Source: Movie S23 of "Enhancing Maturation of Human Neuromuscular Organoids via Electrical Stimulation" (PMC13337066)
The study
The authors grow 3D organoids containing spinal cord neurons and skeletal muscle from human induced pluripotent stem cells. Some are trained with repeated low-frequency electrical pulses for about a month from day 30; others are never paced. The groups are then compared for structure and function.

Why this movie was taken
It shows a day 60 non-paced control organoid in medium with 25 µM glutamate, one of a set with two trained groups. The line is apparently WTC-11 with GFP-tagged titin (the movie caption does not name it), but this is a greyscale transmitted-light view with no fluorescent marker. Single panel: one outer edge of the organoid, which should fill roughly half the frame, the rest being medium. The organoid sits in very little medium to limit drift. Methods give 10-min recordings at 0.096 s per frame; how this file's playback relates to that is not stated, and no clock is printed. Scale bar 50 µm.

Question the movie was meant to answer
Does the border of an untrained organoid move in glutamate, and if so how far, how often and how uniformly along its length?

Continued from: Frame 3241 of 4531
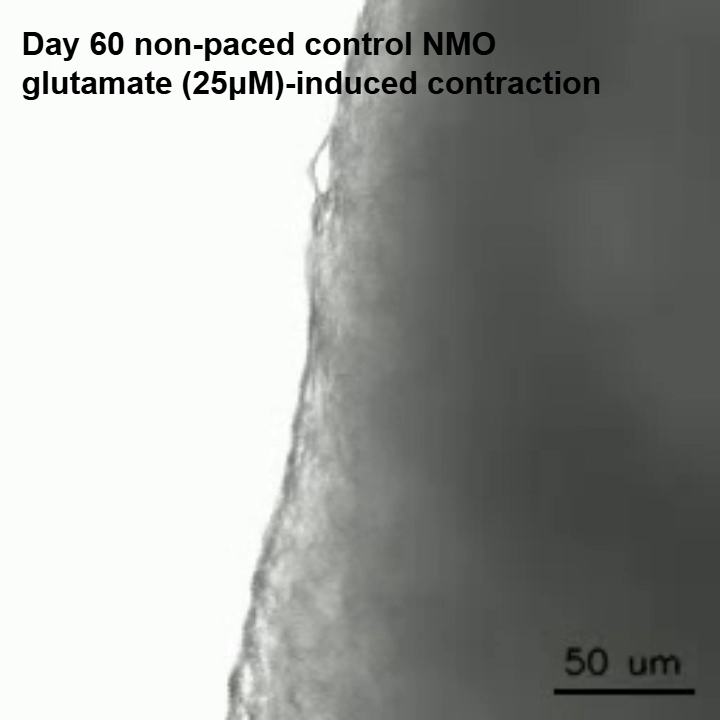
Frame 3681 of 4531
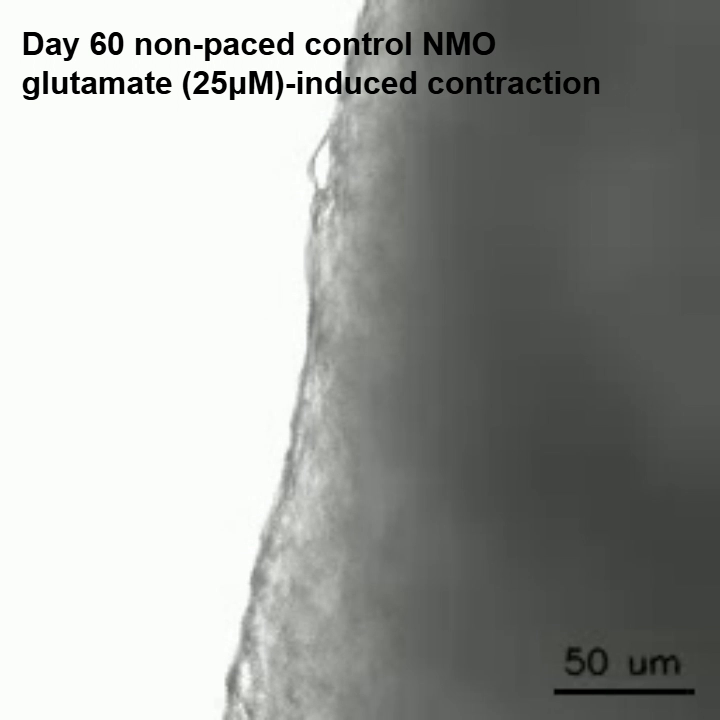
The organoid's muscle stays at rest, with no visible pull on the edge. The far stretch creeps outward by about 1 µm and the blister slides another 1–1.5 µm along the border in its earlier direction, without inward movement or a new notch. The creep has kept the same direction for several intervals, so slow settling or rolling still fits better than fibre shortening. The blister's wall looks slightly rounder again, so its earlier angular profile was minor and is not evidence of rising surface tension.

If each movie frame is one recorded frame, this adds about 42 s, making roughly four and a half minutes without another strong pull. The earlier run of small tugs has not continued or built up into one. A single large contraction and scattered clusters of weak ones give no sign of a regular rhythm. The neuromuscular circuit may be firing rarely, or its output may usually be too weak to move this rim. The still edge cannot separate these.

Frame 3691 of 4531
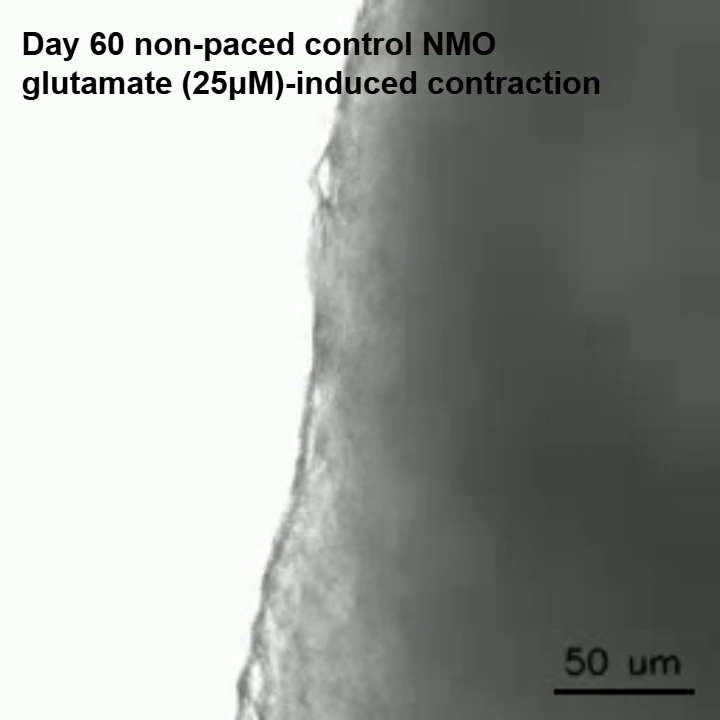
The untrained organoid's muscle probably contracts again. The rim moves inward by about 4–5 µm along the middle and far stretches but only 1–2 µm near the blister, and it also slides about 2–3 µm along the border toward the far stretch, against its slow creep. This takes under a second if each movie frame is one recorded frame, far too fast for settling.

No deep notch forms, although the blister narrows and its wall becomes more angular. The movement is largest away from the blister, the same gradient as the small twitches, but is bigger than any of them and carries the rim sideways as well. Fibres under the far stretch may be pulling harder, or fibres deeper in the tissue or beyond this view may be tugging or pivoting the whole rim. So far the displacement is well short of the one strong pull seen before. At the assumed rate nearly five minutes separate the two, consistent with rare, irregular bursts of motor neuron firing, but also with spontaneous contraction. Relaxation is not yet visible.

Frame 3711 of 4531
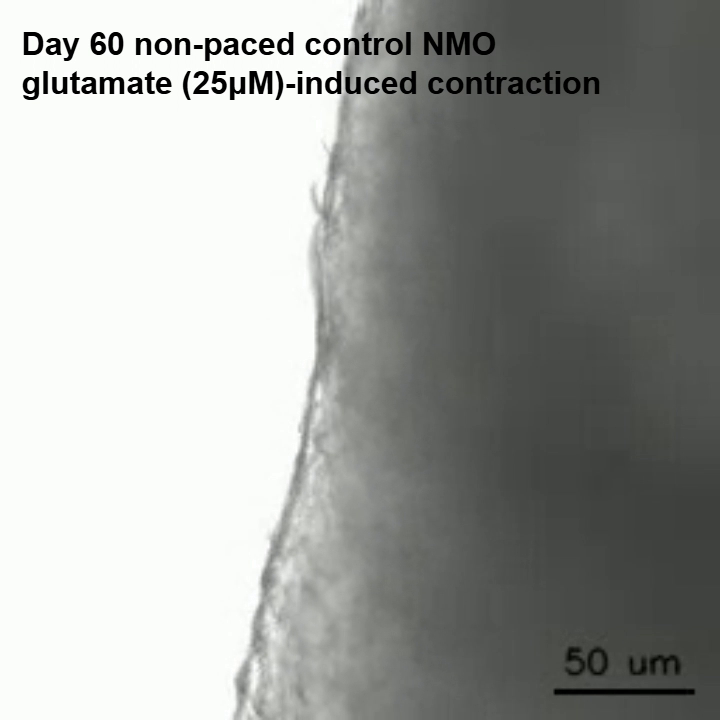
The untrained organoid's muscle pulls hard on the whole visible edge, then largely relaxes. The middle border moves inward by about 11 µm and the ends by roughly 8–11 µm, in about half a second if each movie frame is one recorded frame. Added to the tug that began this contraction, the middle and far stretches have been drawn in by about 13–17 µm from rest and the blister end by about 11–13 µm, at least as much as in the first strong pull. Within about a second the rim recovers roughly half the fast pull, and nearly all of it by the end, although it has not yet regained its resting position.

Shortening faster than recoil fits active contraction followed by calcium clearance and elastic return. A building burst of motor neuron firing may have recruited more fibres than the initial tug, though contraction spreading from muscle to muscle remains possible. This fast phase displaces the edge rather evenly, without a deep notch, which suggests that broad or deep pulling moved much of the organoid. The blister's closed outline gives way to projecting strands that persist, probably its wall folded or rolled out of profile, although rupture is possible.

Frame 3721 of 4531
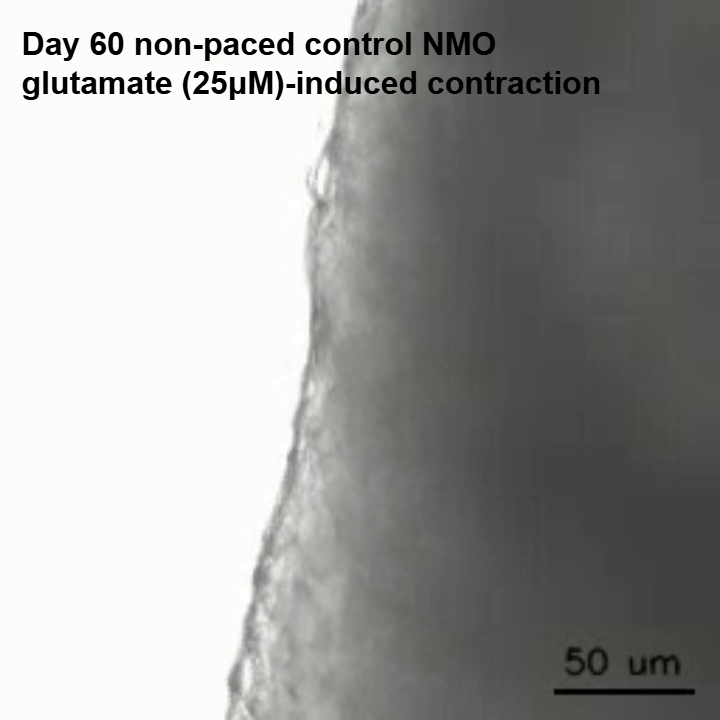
The muscle keeps relaxing after the hard pull, and the stretched tissue carries the edge farther outward. The middle and far stretches recover another 3–4 µm and the border nearest the blister about 1–2 µm, which brings the edge to within about 1 µm of where it rested before this contraction began. Rim bumps and texture move with the surface, and the mid-edge dip becomes shallower. The movement takes most of a second or more if each movie frame is one recorded frame, much slower than the pull itself. That fits calcium clearance and cross-bridge detachment followed by viscous recoil of matrix and cells, and it undoes the initial tug as well as the hard pull.

The blister's strands rejoin in profile as a small, thin-walled loop, making folding or rolling likelier than rupture. The strong pulls so far have been transient and largely reversible, with glutamate still present, but the trigger remains untested.

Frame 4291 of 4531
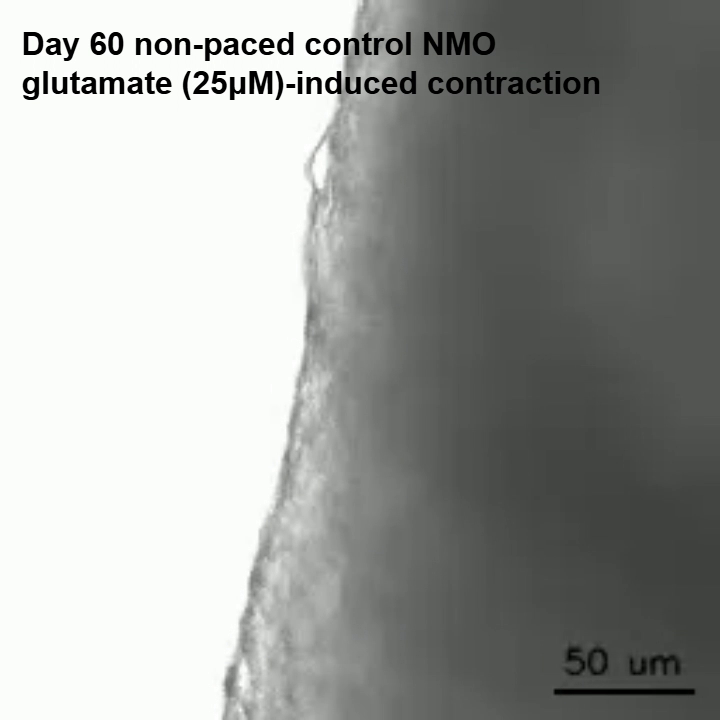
The untrained organoid's tissue finishes recoiling from the second strong pull, and its muscle then rests. The border moves outward by about another 2 µm along the middle, 1 µm at the far end and less at the blister, while the mid-edge dip largely flattens. About half of this comes in the first two to three seconds and nearly all within about 9 s, if each movie frame is one recorded frame. The blister slides only about 2–3 µm along the edge away from the far stretch, and more slowly, over some 20–30 s.

The first strong pull ended in much the same way: most of the distance regained within about four seconds, then a last micrometre or so of slow movement. That tail probably reflects viscous matrix and cells settling after the fibres have relaxed. The blister reopens with a continuous wall, further weakening the rupture idea. Apart from slight wobbles of under 1 µm, the remaining minute or so shows no further pull, despite continuing glutamate. Strong contractions remain rare and reversible, and nerve drive remains untested.

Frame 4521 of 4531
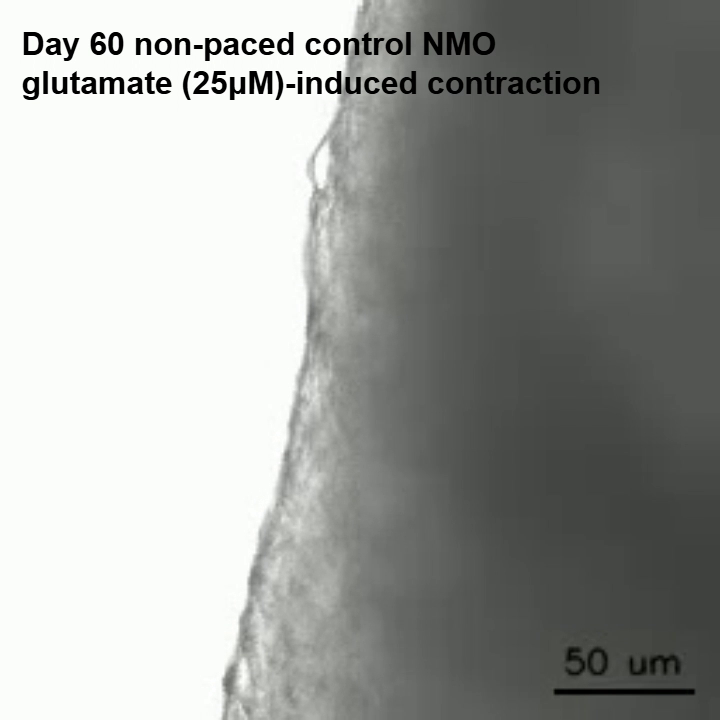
The untrained organoid's muscle stays at rest, with no third strong pull. The border, its bumps and the blister hold position to within about 1 µm, and the blister's wall remains continuous, so the recoil after the second strong pull is essentially complete. The slight smoothing of rim texture comes without border movement and could be compression, so it is not evidence of fibre activity. If each movie frame is one recorded frame, this adds about 22 s of quiet.

Across the movie so far, this border moves in glutamate in two ways. Small tugs of about 1–3 µm, strongest at the stretch farthest from the blister, came mostly in two clusters, one in the first 20 s and one about a minute and a half before the second strong pull. Two strong, reversible pulls drew the edge in by roughly 9–17 µm, nearly five minutes apart at that assumed rate. Sparse motor neuron bursts recruiting few or many fibres would explain this, as would occasional spontaneous contraction. These two are not clean alternatives: in other human organoids with neurons and muscle, curare and botulinum toxin inhibit spontaneous contractions, so those are nerve-driven [PMC8346474]. Without a pre-glutamate baseline or a junction blocker, the movie cannot show what glutamate itself adds.

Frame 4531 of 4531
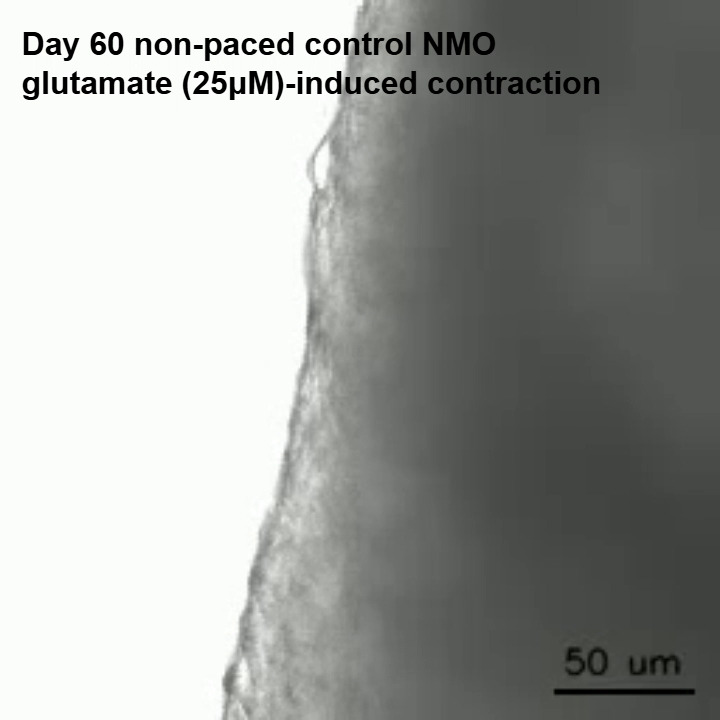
The untrained organoid's muscle ends the movie at rest: the border, its bumps and the blister do not visibly move, and the blister's wall stays continuous. The organoid therefore finishes without a third strong pull or any sustained shortening, although glutamate should still be present. Resting fibres, silent motor neurons and failed transmission would all look the same at this still edge.

The timing needs a caution. At one movie frame per recorded frame, the file lasts just over seven minutes, not the ten described in the methods. It may be trimmed; if it instead spans the full ten minutes, the earlier time estimates are about 1.4 times too short, and the strong pulls began roughly six and a half minutes apart. Either way, strong contractions look rare, with fast shortening and slow recoil. That pattern fits sporadic circuit bursts or spontaneous muscle activity, and two such events are too few to establish a rhythm.

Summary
In this 60-day untrained organoid, glutamate should excite spinal neurons. Their motor neurons would release acetylcholine, and muscle fibres would shorten and drag the border inward, so the edge reports the chain only indirectly. Times assume one movie frame per recorded frame (0.096 s); if the file spans the full 10 min, multiply by about 1.4. In the first 20 s the stretch farthest from the blister made several small tugs of 1–3 µm. At about 67 s a strong pull drew the middle in by about 14–15 µm, folded the rim and its blister, and was almost fully undone within about four seconds. Nearly five minutes without a strong pull followed, with slow outward creep, an isolated flick and a second cluster of tugs of about 1–1.5 µm at roughly 253–277 s. At about 354 s the rim was tugged inward by up to 5 µm and slightly sideways, and within a second a second strong pull took it to 11–17 µm from rest. It recovered just as quickly, the blister reopened, and the tissue rested until the end at 435 s.

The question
Yes, the untrained border moves in glutamate, through frequent-in-bursts but tiny tugs and two strong contractions. The small ones (frames 57, 81, 97–121, 201–209, 1857, 2633 and five between 2705 and 2889) reach 1–3 µm at the far stretch and fade to under 1 µm at the blister. The strong ones (around frames 705 and 3697) involve the whole edge: 9–15 µm in the first, with a mid-edge notch, and 11–17 µm in the second. Neither was uniform, and in both the middle of the border moved more than the blister end. The movie answers the movement question well for this edge. It does not show that glutamate caused the movements: two other untrained organoids filmed by the authors without glutamate (Movies S8 and S12) also pull inward, three times each in recordings with the same number of frames, but by only about 1 to 5 µm. A trained organoid in glutamate (Movie S24) shows four pulls of about 40–60 µm. These are single examples of each, so the larger pulls here are suggestive only.

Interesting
The second strong contraction came in two steps: a graded tug strongest away from the blister (frames 3689–3691), then a hard pull of the whole edge (by 3697). The first also shows a tug of about 2 µm just before it (frame 697), though that could simply be its onset. Different fibre groups may be recruited in turn, by a building motor burst or by muscle-to-muscle spread. The steps of the second are clear, but the cause is a guess. Calcium imaging of neurons and muscle, with and without a junction blocker such as curare, could test it.

The small tugs are confined to one end of the edge and come in clusters, while the strong pulls involve all of it. This could be one weakly driven group of fibres, with full recruitment only rarely; or the organoid may pivot slightly when muscle contracts elsewhere. I am confident that the movements are real and moderately confident that they are muscle-driven. Wider-field imaging at the same speed would show whether the opposite edge moves at the same moments.

The resting border ended about 8–11 µm farther outward along its middle and far stretches than in frame 1, 4–6 µm at and just below the blister, and about 10 µm along the edge. Settling or rolling is likeliest: the untrained organoids without glutamate drift outward by some 40 µm or more, so glutamate is not needed. Cell swelling or lost resting tension would be a poor explanation for tissue that also slides sideways. Whole-organoid imaging with fixed landmarks could tell.

